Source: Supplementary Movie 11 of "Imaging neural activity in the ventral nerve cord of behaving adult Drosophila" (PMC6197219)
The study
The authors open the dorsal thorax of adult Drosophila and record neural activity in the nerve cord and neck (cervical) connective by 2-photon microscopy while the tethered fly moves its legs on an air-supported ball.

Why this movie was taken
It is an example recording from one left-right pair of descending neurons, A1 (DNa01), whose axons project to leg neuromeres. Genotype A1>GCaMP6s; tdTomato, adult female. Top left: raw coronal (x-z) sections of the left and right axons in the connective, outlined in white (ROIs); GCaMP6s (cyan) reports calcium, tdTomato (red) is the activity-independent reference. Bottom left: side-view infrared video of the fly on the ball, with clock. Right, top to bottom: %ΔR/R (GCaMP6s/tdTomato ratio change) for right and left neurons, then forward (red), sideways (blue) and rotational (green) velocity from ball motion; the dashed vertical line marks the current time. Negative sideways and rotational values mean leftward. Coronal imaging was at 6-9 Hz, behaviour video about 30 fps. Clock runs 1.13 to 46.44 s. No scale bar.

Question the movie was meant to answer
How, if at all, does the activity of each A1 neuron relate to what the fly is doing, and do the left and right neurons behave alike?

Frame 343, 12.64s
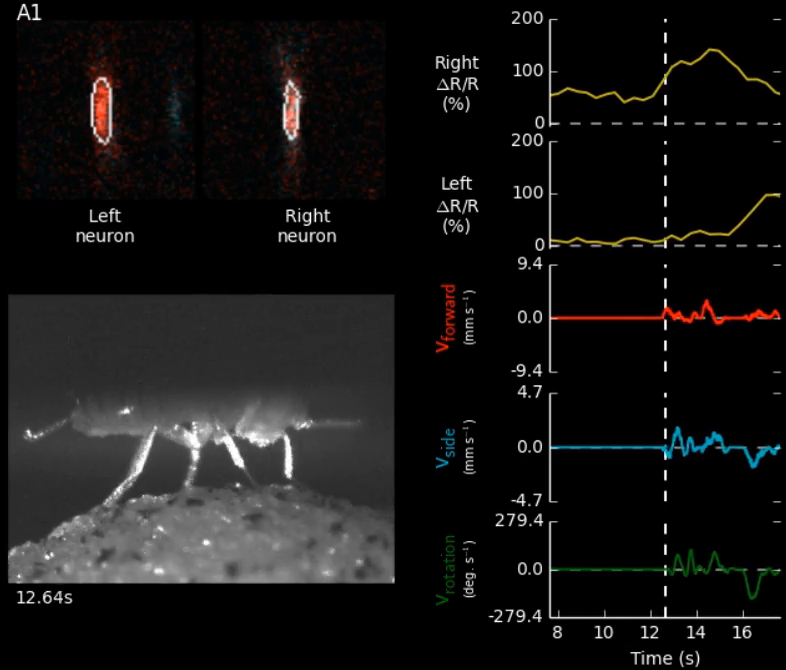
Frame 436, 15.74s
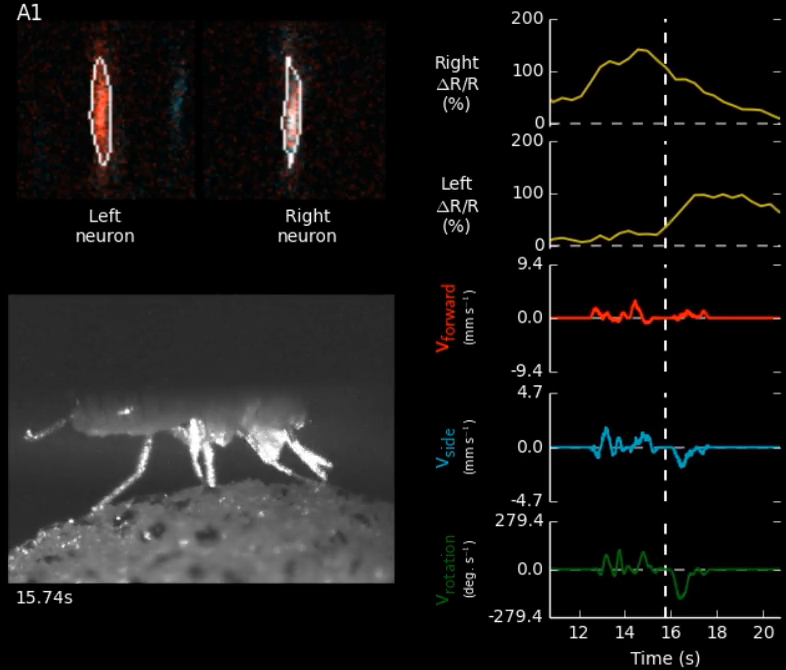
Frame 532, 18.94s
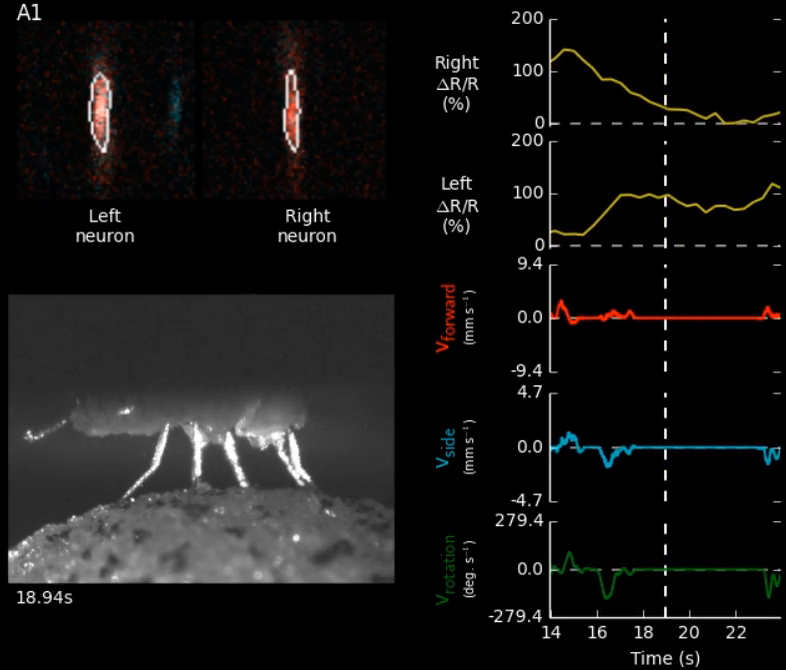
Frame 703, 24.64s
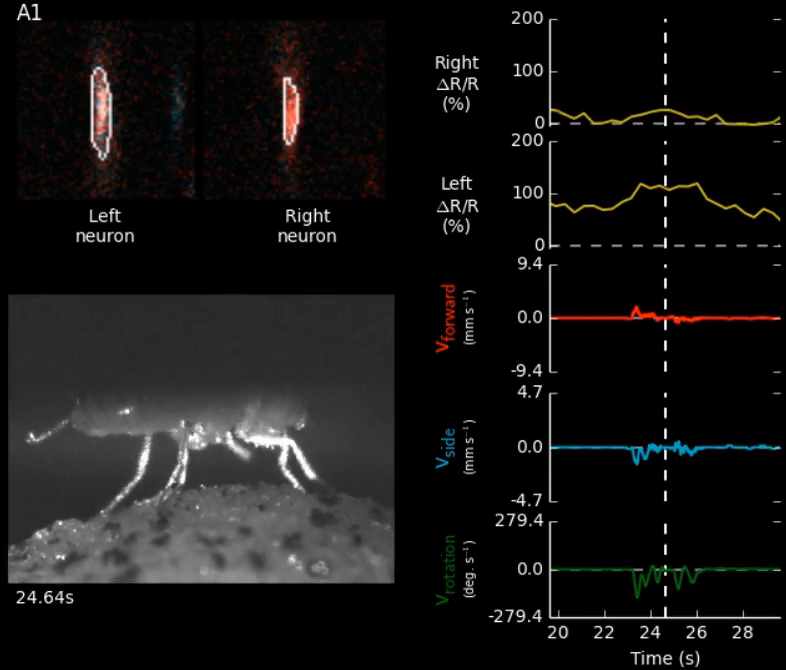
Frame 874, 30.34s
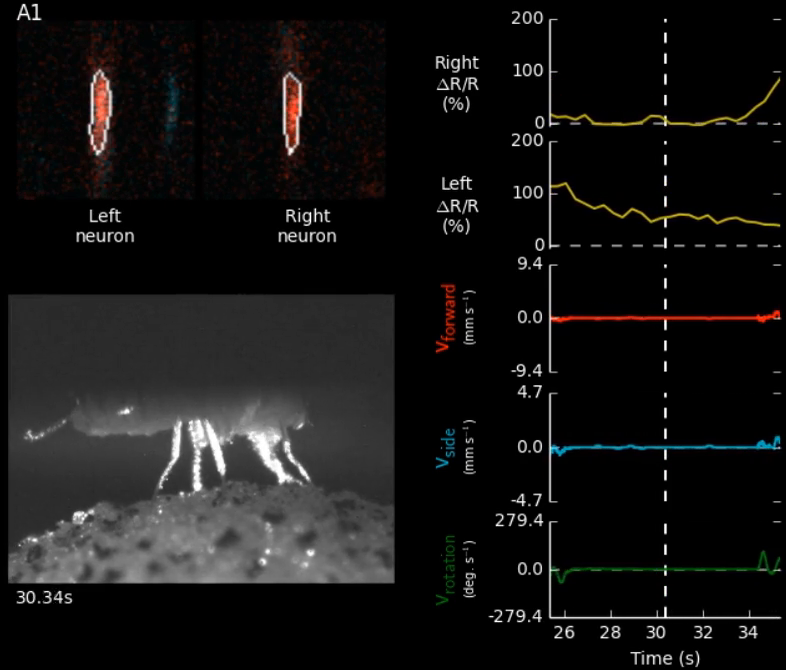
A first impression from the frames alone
A turn to the opposite side seems to erase the standing calcium plateau, as if the pair stored the last turn direction. Seen: after the first right turn, right ΔR/R fell only to about 40-65% and stayed there through about 8 s of standing. After the second, larger right bout a left turn followed at once, and the right signal drained from about 140% toward zero by about 22 s. It then stayed near zero until about 33 s, while the left held 65-97% through the stand. After the 23-26 s left bout the left dropped quickly and then held near 50-60% for several seconds. The same right axon therefore shows a plateau when no opposite turn follows and a nearly complete decay when one does. Inference: persistent firing on the side last used, reset by opposite-side drive, would behave this way, and a fixed slow clearance rate would not. Evidence against a simple switch: the right turns at 34-36 s lowered the left only to about 40%.

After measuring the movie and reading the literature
Steering-neuron glow lingers after some turns, not others
In one fly, calcium in a steering neuron stayed high in all three stands that followed turns to its own side and fell in both pauses that followed a turn the other way, but both falls were in the right neuron and the clearer one began before the opposite turn, so a reset memory of turn direction is neither shown nor excluded.

What could not be tested comes first: no voltage was recorded, no upstream neuron was silenced, and no other movie shows A1 calcium. Cause is therefore open, and everything here concerns one fly.

The first reader's observation is real. The right DNa01 axon stayed near 56% while the fly stood after a lone right turn, yet fell from 142% to about 5% when a left turn followed a right bout. A ratio measured from the displayed axon pixels agrees with the plotted traces (r 0.96 and 0.98), so this is not a drawing or focus artefact. Counted across the movie, 3 of 3 stands after same-side turns kept a raised level, and 2 of 2 pauses after an opposite turn fell. Both falls are in the right axon, and in the second the legs were still moving.

Does the opposite turn do the erasing? Evidence splits. Against it, the right signal had lost a third of its peak before leftward rotation began at 15.98 s, and began falling before the left axon rose. Its 2.6 s half-time is ordinary for this sensor in neck-connective axons: 0.9-2.5 s in 12 MDN peaks, 3.0-4.9 s in 4 dMAN peaks. In 3 of 6 bouts the raised opposite axon went up. The paper's averages show the opposite axon ending about where it began (Fig. 5d,e).

For it, a reset term improves the right axon's fit from R2 0.65 to 0.80 and cuts held-out error in one split from 29 to 23, with no split made worse; the left axon gains almost nothing. Early draining also does not refute a later loss of the floor, and calcium may lead ball motion by 0.5-1 s.

I lean, at about even odds, to side-specific drive that continues in some stands and not others, with ordinary clearance when it ends. Reset gets about a quarter. The three still stands had different leg positions, so posture could supply such drive; a single side view cannot tell.

Fig. 5c prints this recording without comment. The nearest paper opened, PMC12279373, gives opponent steering, sustained DNa01 signals and an example of DNa01 hyperpolarising at a brief stop; silkmoth flip-flop descending neurons are the closest lasting switched state (PMC6018430). What is left as new is small: standing DNa01 calcium that differs with the preceding turns. The deposited 8784 s from four flies could test it.

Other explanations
(1) Opposite-side drive cancels a lasting activity level (flip-flop or see-saw). For: 2 of 2 post-reversal pauses fell, 3 of 3 same-side stands held; right-axon fits and one of two right held-out splits improve clearly; see-saw input is described for steering neurons (PMC12279373). Against: both falls are one axon, only one was a still stand; opposite axon rose in 3 of 6 bouts; the 16 s fall began before the turn; left fits gain nothing. About 25%.

(2) Slow calcium clearance alone, no firing in stands. For: left fits one kernel of about 4 s half-time (R2 0.91); PMC12279373 shows an example in which DNa01 hyperpolarises at a brief stop. Against: right held 50-60% for 6 s yet later halved in 2.6 s; one kernel shared by both axons reaches R2 0.77 at most. About 15%.

(3) Held asymmetric posture, a possible source of the ongoing drive in the best explanation and not counted separately. For: the three still stands have different leg positions. Against: one side view, 3 stands; PMC9605690 found joint angles add little to behaviour in predicting DN activity. Untested.

(4) ROI, focus, bleaching or display artefact. Against: independent ratio r 0.96-0.98. Under 5%.

Remainder, about 5%: other.

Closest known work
Nearest, PMC12279373 (opened, passages): patch recordings in walking flies; DNa01 predicts sustained low-gain steering; right-left difference predicts turning, with similar results in dual DNa01 recordings; see-saw excitation and inhibition described for DNa02; an example in which DNa01 hyperpolarises at a brief stop; DNa02 carries latent lateral odour responses in immobile flies. Left as new: DNa01 calcium that stays raised through seconds-long stands and differs with the preceding turns, in one fly.

PMC6018430 (opened, passages): silkmoth LAL descending neurons with flip-flop firing toggled by pheromone and tied to walking direction. Same idea of a lasting, switched state; insect, trigger and method differ.

PMC12778575 (opened, passages): DNa01 calcium tracks ipsiversive turns; walking versus not walking compared; no turn-history test in the passages read.

PMC9605690 (opened, passages): DN population imaging; warns that slow GCaMP6s decay carries signal into the next behaviour.

PMC4917559 (found, not opened): review of the lateral accessory lobe.

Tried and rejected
Display or ROI artefact: rejected by pixel ratios. Leaky integrator with subtractive opposite yaw: gains at most 0.03 R2. Multiplicative reset: NOT rejected; it helps the right axon, clearly in one of two held-out splits, and hardly the left. My earlier statement that it hardly generalises to held-out time was too strong. Leg motion as the source of the first plateau: medians 1.2-1.8 in stand 1, 1.2-1.4 in stand 2, about 1.0 in late stand 3, so gross motion does not explain it; posture is open. Finer timing: limited by 0.41 s image refresh, unknown smoothing and uncertain alignment to the ball.

